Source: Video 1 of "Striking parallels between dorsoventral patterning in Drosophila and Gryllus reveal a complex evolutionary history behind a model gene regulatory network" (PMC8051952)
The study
The authors use parental RNAi (double-stranded RNA injected into adult females, whose eggs are then examined), live imaging and marker gene staining to test what the BMP and Toll signalling pathways do in setting up the dorsoventral axis of the cricket embryo.

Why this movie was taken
It compares early development in a control egg (top, labelled "control") and an egg with knockdown of the BMP ligand gene Gb-dpp2 (bottom, labelled "dpp2 RNAi"). Both eggs carry the pXLBGact Histone2B:eGFP transgene, a ubiquitously active promoter driving a fluorescent histone, so nuclei appear white on a dark background. Whole eggs are shown, anterior to the left and ventral down. Filming starts at the uniform blastoderm stage (egg stage 2) and runs until about embryonic stage 5. The printed clock reads 0 h in the first frame and 46 h in the last usable frame. No scale bar is visible in the frames supplied.

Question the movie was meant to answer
How do the distribution of nuclei and the shape and position of the forming embryo change over time, and do they differ between the control and the Gb-dpp2 RNAi egg?

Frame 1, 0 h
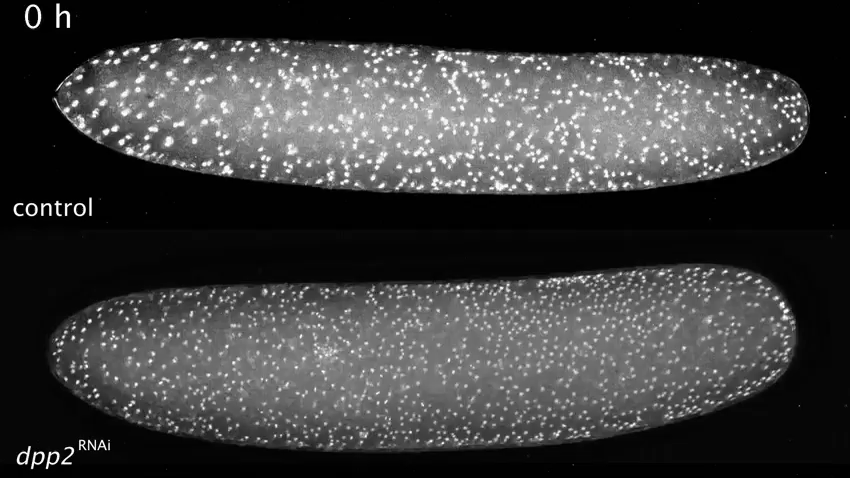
The cricket egg is a large yolk mass whose dividing nuclei have reached the surface, where they build the blastoderm that will supply both the embryo and its extraembryonic membranes. In normal *Gryllus* development, cells toward the posterior and ventrolateral egg gather into a compact germ anlage, while the remaining blastoderm becomes mainly serosa, a thin covering with large, widely spaced nuclei. In insects generally, BMP signalling is strongest dorsally, where it promotes dorsal and extraembryonic fates, and Toll acts ventrally. Parental RNAi against *Gb-dpp2* lowers a BMP ligand, so the experiment asks whether cells still partition along the dorsoventral axis without it.

Both eggs are now at the uniform blastoderm stage: Histone2B:eGFP marks nuclei from pole to pole and from dorsal to ventral, with local unevenness but no condensed embryonic rudiment. Reaching and populating the surface has therefore not visibly failed after knockdown. The control's nuclei look larger and sparser, the knockdown's smaller and more numerous, somewhat crowded toward the posterior dorsal side. The knockdown egg is probably about one division round ahead, or the eggs differ in size, orientation or imaging; with one egg each, I would not yet attribute this to lost BMP signalling. Dorsoventral fates may already differ molecularly, but a histone reporter cannot show that.

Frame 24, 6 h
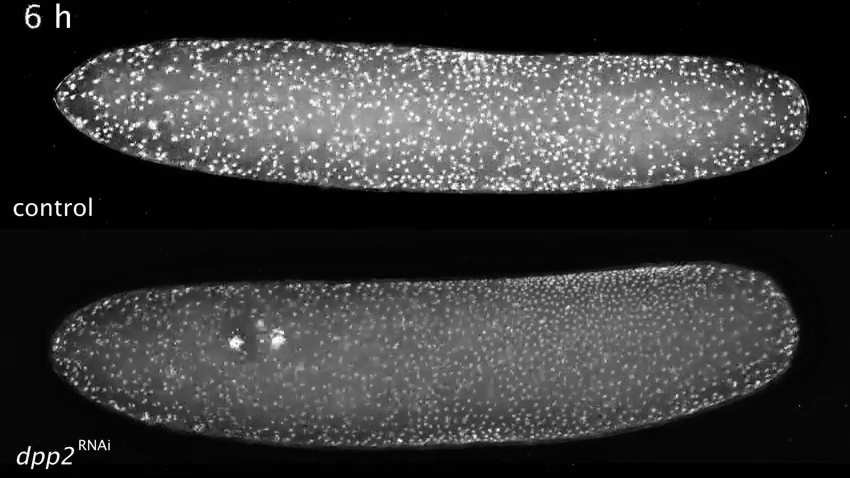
The control blastoderm is still multiplying and filling in its surface: over six hours its Histone2B:eGFP nuclei become smaller and about half again as numerous, as division without egg growth would produce. Individual mitoses cannot be followed here. Nuclei are now most crowded through the middle of the egg, along the dorsal and ventral margins alike, which partly reflects viewing the curved surface edge-on; no rudiment has a boundary and no ventral bias is clear yet.

The control's shift toward the knockdown's finer nuclear pattern supports a difference in developmental age: only now does it reach the density the knockdown had at the start, so the knockdown may be about six hours ahead.

The knockdown's posterior dorsal crowding persists and tightens into an evenly spaced field. Cells there may be starting to gather into embryonic tissue, which reduced BMP could favour dorsally, but greater age or egg orientation could produce the same crowding.

In the knockdown's anterior half, one cluster is present from the start, and bright clumps beside a shifting dark patch appear from about 4 h. These are probably yolk-associated nuclei or local damage, and their link to *Gb-dpp2* is unclear.

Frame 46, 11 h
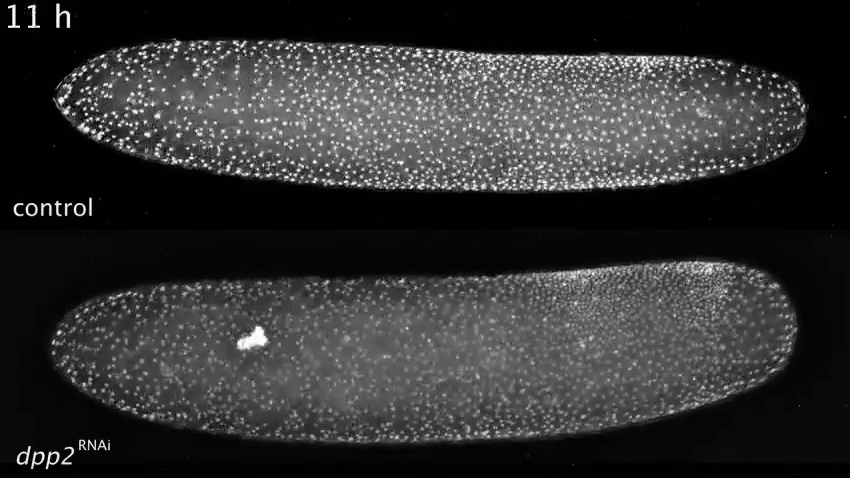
The control blastoderm is changing from an irregular scatter of nuclei into a more regular sheet. Between about 7 and 11 h its Histone2B:eGFP nuclei become smaller and more evenly spaced, and nearly a third more numerous than at 6 h, consistent with further division plus spreading; cells settling against neighbours may contribute, but no membranes are labelled. Packing is tightest from mid-egg into the posterior half, including the dorsal side, while the anterior and the extreme posterior pole stay sparser.

Posterior dorsal crowding therefore arises in the control too, so a difference in developmental age could explain much of it in the knockdown.

The knockdown goes further. Its posterior dorsal nuclei pack into a finer, denser field, with a sharper posterior edge from about 10 h, while nuclei elsewhere remain sparse. Cells are probably gathering there, perhaps helped by local division. Reduced BMP could favour embryonic behaviour dorsally, but orientation and age remain alternatives.

The knockdown's anterior clumps fuse into one compact mass between about 8 and 9 h, probably yolk-associated nuclei or a wound-like aggregate.

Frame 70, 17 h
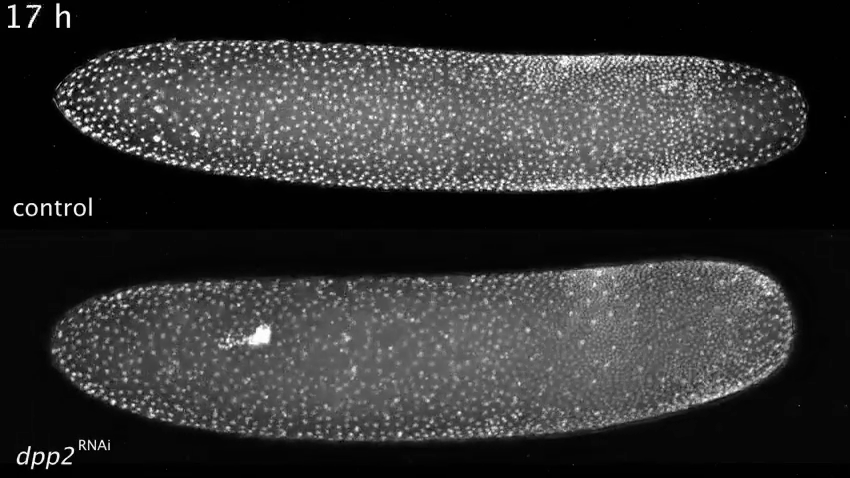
The knockdown blastoderm is separating into a dense posterior cell sheet and a sparse anterior one, with much less dorsoventral difference than before. Its fine-grained posterior dorsal field has spread across the flank toward the ventral side, while its posterior edge advanced to the pole, mainly from about 13 to 16 h. Cell movement and division could both contribute. Anteriorly, nuclei are larger and well separated, as expected of future serosa, so anterior-posterior partitioning appears intact. Reduced BMP probably lets cells around the posterior circumference take embryonic fate, although the far side is hidden.

The control condenses later and less uniformly. Cells crowd along the posterior dorsal and ventral margins, the latter strongly by 17 h, and by then a belt of finer nuclei also crosses the posterior flank and ends abruptly before a sparse pole. The knockdown showed a similar posterior edge at about 10 to 11 h, so age probably explains much of its lead. It explains less easily why the flank between the control's two margins stays looser ahead of that belt, whereas the knockdown sheet is even from dorsal to ventral.

The knockdown's anterior mass begins to trail granular, possibly degenerating material anteriorly from about 13 h.

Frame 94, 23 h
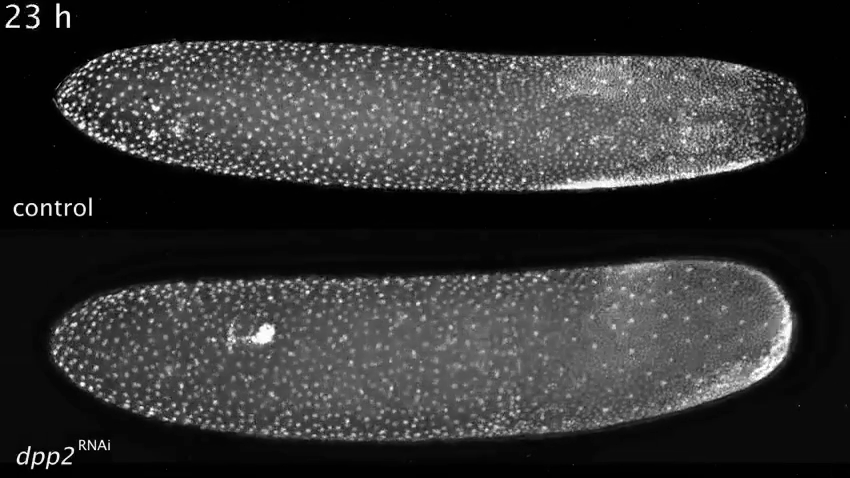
Both eggs are now compacting their embryonic cells into a germ anlage, but in different arrangements. The control gathers cells into two separate fields: a fine-grained patch on the dorsolateral flank and, from about 20 h, a bright, thickening band along the posterior ventral margin. Sparser nuclei lie between them anteriorly, while posteriorly a patchy belt of fine nuclei links them and the extreme pole stays sparse. The dorsolateral patch shifts steadily ventrally, so the two fields are probably the halves of a bilateral anlage, with the ventral band one half seen edge-on. Converging cells and a deepening epithelium could both thicken them.

The knockdown keeps one continuous fine sheet across dorsal and lateral posterior egg. Its front runs almost straight across the flank and retreats slightly toward the pole, with a slightly denser belt behind it that may be future head tissue spread around the egg. From about 21 h a dense crescent forms over the pole and posterior ventral edge. That fits a more radially arranged embryo contracting posteriorly, as expected if low BMP expands embryonic fate dorsally, although the crescent is heavier ventrally.

Large, well-spaced nuclei stand out against the knockdown's fine sheet. They are probably yolk nuclei beneath or serosal cells above; this view cannot resolve depth.

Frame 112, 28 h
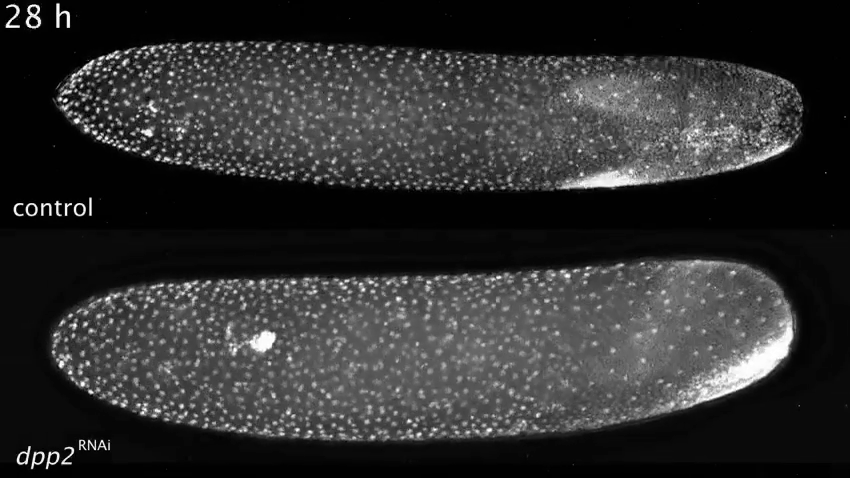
Both eggs are now drawing embryonic cells together, and the sheets are shortening from their anterior ends. In the control, the front of the ventral band retreats posteriorly as it thickens into a compact bulge, most clearly from about 26 h. The dorsolateral patch moves ventrally toward it and gains a sharper, oblique anterior edge, while sparse, probably serosal nuclei occupy the narrowing notch between them. Cells on the flank shift ventrally together, so convergence toward a midline lying on the visible flank is probably building the anlage, with a deepening epithelium adding to it.

The knockdown's dorsal and lateral front also recedes toward the pole, by about 7 to 8% of egg length since 23 h and a little faster dorsally, but without two fields approaching each other. Its thickest tissue builds farther posteriorly. From 24 to 27 h the polar crescent fades dorsally and swells into a dense posterior ventral mass, so contraction is mainly lengthwise but ends asymmetrically in this egg. Some dorsoventral cue may survive low BMP, but the bias could also be individual: in another *Gb-dpp2* knockdown egg from the same study, the dense tissue gathers at the pole itself, without this long ventral mass. Bulging egg curvature or orientation could exaggerate it.

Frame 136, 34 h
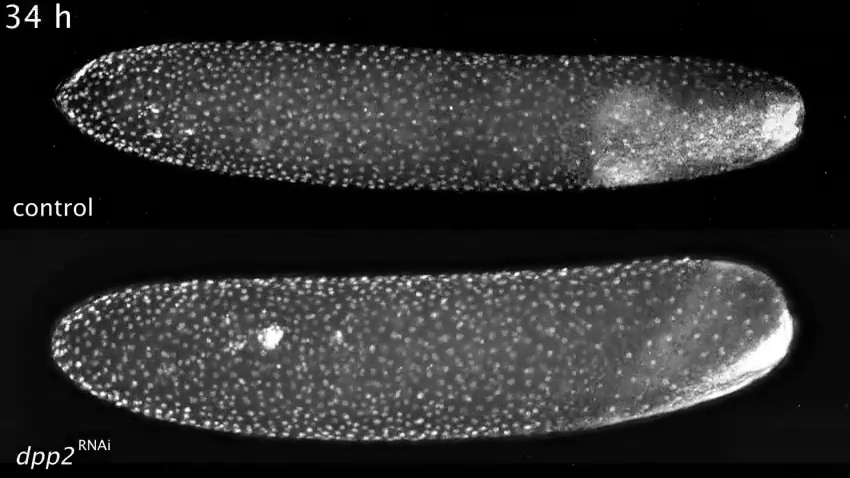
The control germ anlage is resolving into a germ band with distinct regions. From 29 to 31 h a dense streak on the posterior flank lengthens anteriorly, joining scattered patches into one tract; by 34 h the dorsolateral and ventral fields share a sharp anterior edge, probably as paired head lobes. The pole brightens rapidly from about 31 h, probably the future posterior growth region. The dorsal edge of the fine-grained tissue sweeps ventrally, leaving sparse, probably serosal nuclei on the posterior dorsal flank.

The dense ventral tissue also moves onto the visible flank. The two fields move in opposite directions, each toward the streak, which stays in place, so the embryo is closing on its midline from both sides rather than simply rotating about the long axis. The streak therefore probably marks the ventral midline, and this egg is seen somewhat from its ventral side.

The knockdown shows no such convergence. Its front recedes further, faster dorsally (about 5% of egg length) than on the flank, and so becomes more oblique; its posterior ventral mass tightens toward the pole, and a thin ventral strip persists anteriorly. Fine tissue still reaches its dorsal margin, without visible head lobes. Reduced BMP probably keeps the embryonic field dorsally broad, though a hidden far side could conceal structure.

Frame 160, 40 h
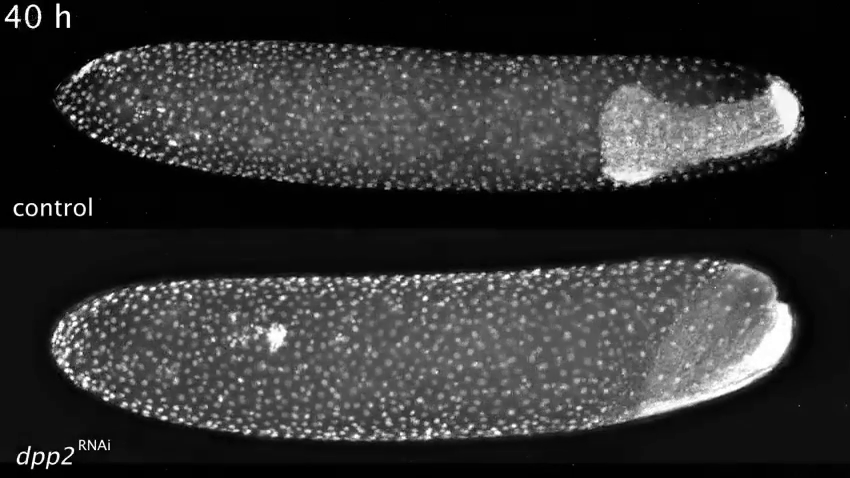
The control germ band is taking its definitive shape and separating from the serosa. Its anterior edge barely moves, but the trunk behind it narrows by roughly a sixth, so a broad head region now meets a slender trunk, which supports my head-lobe reading. Cells probably converge toward the midline. From about 37 h a gap opens along the ventral margin, with sparse, probably serosal nuclei outside the band, so the serosa is probably closing around the embryo as it sinks. The dense posterior end, outlined by a thin furrow from about 35 h, spreads dorsally around the pole from about 39 h, perhaps beginning anatrepsis, the tail-first move into the yolk.

The knockdown sheet never narrows laterally. Its oblique front sharpens while receding slightly, still reaching the dorsal margin, as expected if low BMP leaves dorsal cells embryonic. A polar notch deepens between this sheet and the posterior ventral mass, probably a tissue fold as contraction continues. The large nuclei scattered through the sheet stay at about half the density of the neighbouring serosa, as they have since about 19 h, and do not spread in from the front. They are therefore more likely yolk nuclei beneath the embryo than serosa already covering it.

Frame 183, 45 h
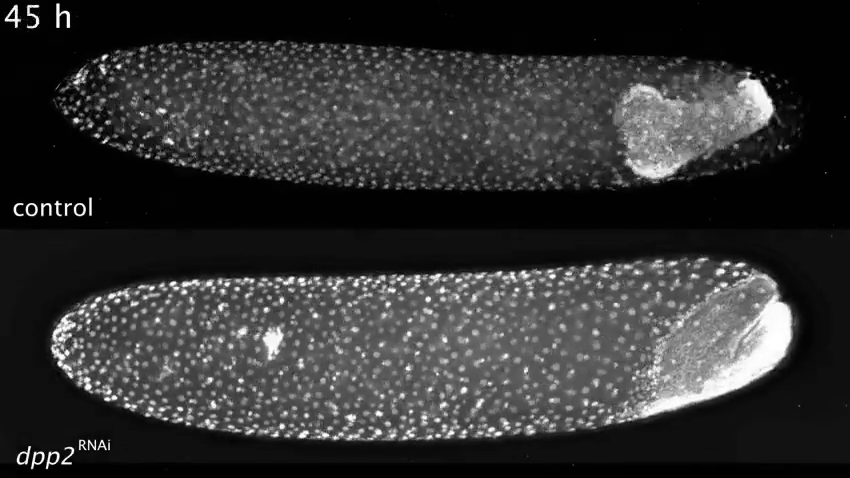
The control germ band is leaving the egg surface at the posterior pole, which supports my anatrepsis guess. Its dense tail draws away from the pole, gradually from about 41 h and clearly by 45 h, and scattered serosal nuclei now surround the vacated tip. From about 41 h a fainter, blurred signal appears dorsal to the tail and extends anteriorly alongside the trunk, probably the tail tip turning into the yolk and advancing out of focus. The serosa has probably closed over the pole. The front recedes about as far as the tail advances, and the visible band shortens by roughly a quarter; continued compaction and the tail turning inward probably both contribute. The head lobes become rounder, with dense rims.

The knockdown embryo remains a broad cap at the pole, without head lobes or a slender trunk. Its oblique front gains a crisp rim as its dorsal end retreats, and large serosal nuclei advance along the dorsal margin, so serosal spreading seems at least partly intact. From about 42 h, creases run obliquely from the polar notch, supporting a fold: an over-wide sheet is probably buckling as it contracts. Low BMP thus appears to spare lengthwise condensation but prevent lateral narrowing, though this is one egg.

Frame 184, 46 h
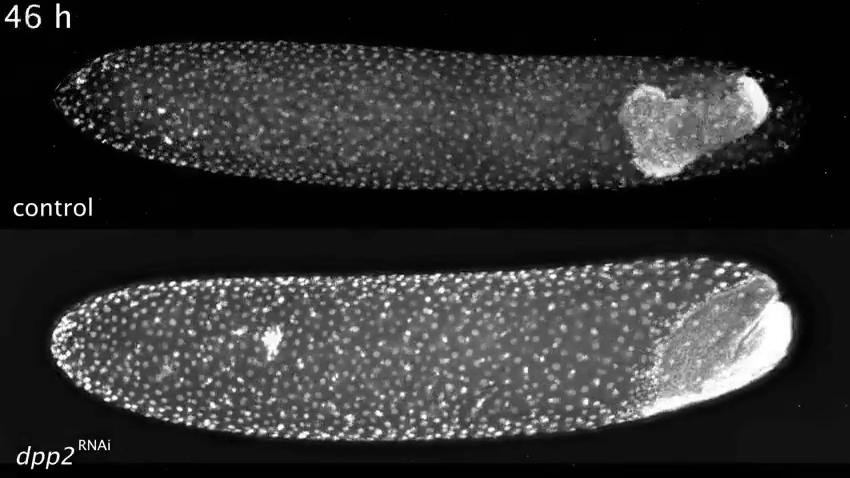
The control germ band is still compacting while its tail leaves the surface: over this last half hour its head edge shifts slightly posteriorly and its dense tail slightly anteriorly. Movement at both ends favours real shortening over tail tilting alone, although sinking into the yolk could add to it. Signal weakens in the trunk just behind the head lobes, perhaps because tissue there is thinner or deeper, but one frame cannot separate this from image compression.

The knockdown does not visibly change. Its broad cap, oblique rim, polar creases and dense posterior ventral mass persist; half an hour is too short to tell slow contraction from a stall, but no head lobes or narrow trunk have formed.

Across the movie, both eggs separate embryonic from probable serosal cells and condense posteriorly, but only the control narrows laterally. Lowered BMP therefore probably leaves dorsal cells in the embryonic sheet. The posterior ventral bias may reflect some remaining asymmetry, but another *Gb-dpp2* knockdown egg from the same study has a nearly transverse front and dense tissue at the pole, so the bias may be particular to this egg. Histone signal cannot show which fates those cells hold; marker gene staining could.

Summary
A cricket egg first populates its yolk surface with nuclei, then divides them between a compact embryo and a thin serosa. Histone2B:eGFP shows both eggs covered by scattered nuclei at 0 h. Control nuclei become smaller and almost twice as numerous by about 11 h, consistent with division, and cells in the posterior half then crowd together. By 23 h the control has two fields, a dorsolateral patch and a dense band along the posterior ventral margin, which move toward each other from opposite sides of a midline on the visible flank. By 34 h they have joined into a continuous germ band, and by 40 h it has broad head lobes and a slender trunk. Its tail leaves the pole by 45 h, probably starting anatrepsis (the tail-first move into the yolk) beneath a closing serosa.

The *Gb-dpp2* knockdown forms a fine posterior dorsal field by 11 h, which spreads across the flank by 17 h as one continuous sheet. It shortens toward the pole and thickens posterior-ventrally from 24 to 27 h, but remains a broad, creased cap at 46 h. Reduced BMP probably leaves dorsal cells embryonic, so the sheet does not narrow.

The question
Nuclei begin broadly distributed in both eggs, then separate into a dense posterior embryo and a sparse covering. The outcomes differ: the control embryo narrows into a lobed germ band with sparse nuclei on both sides (40 and 46 h), whereas the knockdown embryo still spans the visible flank nearly to the dorsal margin, without head lobes or a slender trunk. The 28 h frame shows both condensing, the knockdown more posteriorly.

The movie answers the descriptive question clearly for these two eggs, but only partly for the effect of *Gb-dpp2*. There is one egg per condition, the knockdown starts at a nuclear density the control reaches only about 6 h later, orientations may differ, the far sides are hidden, and histone does not report fate. The lead in age cannot explain the final shape, because the younger control is the one that forms lobes and a trunk.

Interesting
1. The knockdown retains probable serosa over most of the anterior egg (28 to 46 h). Anterior-posterior cues may therefore specify much of the serosa without high BMP, although residual *Gb-dpp2* or another ligand could contribute. In the milkweed bug, loss of BMP signalling also left anterior-posterior position unshifted (PMC4423117). Moderately confident; test with serosal markers and phosphorylated Mad staining in several knockdown eggs.

2. This knockdown egg condenses with a posterior ventral bias (28 to 46 h). Toll or other cues may keep some dorsoventral polarity, or egg curvature and orientation may bias contraction. Another *Gb-dpp2* knockdown egg from the same study contracts with a nearly transverse front and dense tissue at the pole, so I have low confidence that the bias is general; in the milkweed bug, BMP loss abolishes dorsoventral polarity altogether (PMC4423117). Combine Toll and *Gb-dpp2* RNAi, and image from all sides.

3. The knockdown sheet develops a polar notch by 40 h and oblique creases from about 42 h. Lengthwise contraction without lateral narrowing may make an over-wide sheet buckle, though abnormal invagination or attachment to the serosa could look similar. Low to moderate confidence; use light-sheet cell tracking with a membrane marker, then laser cuts to test tension.

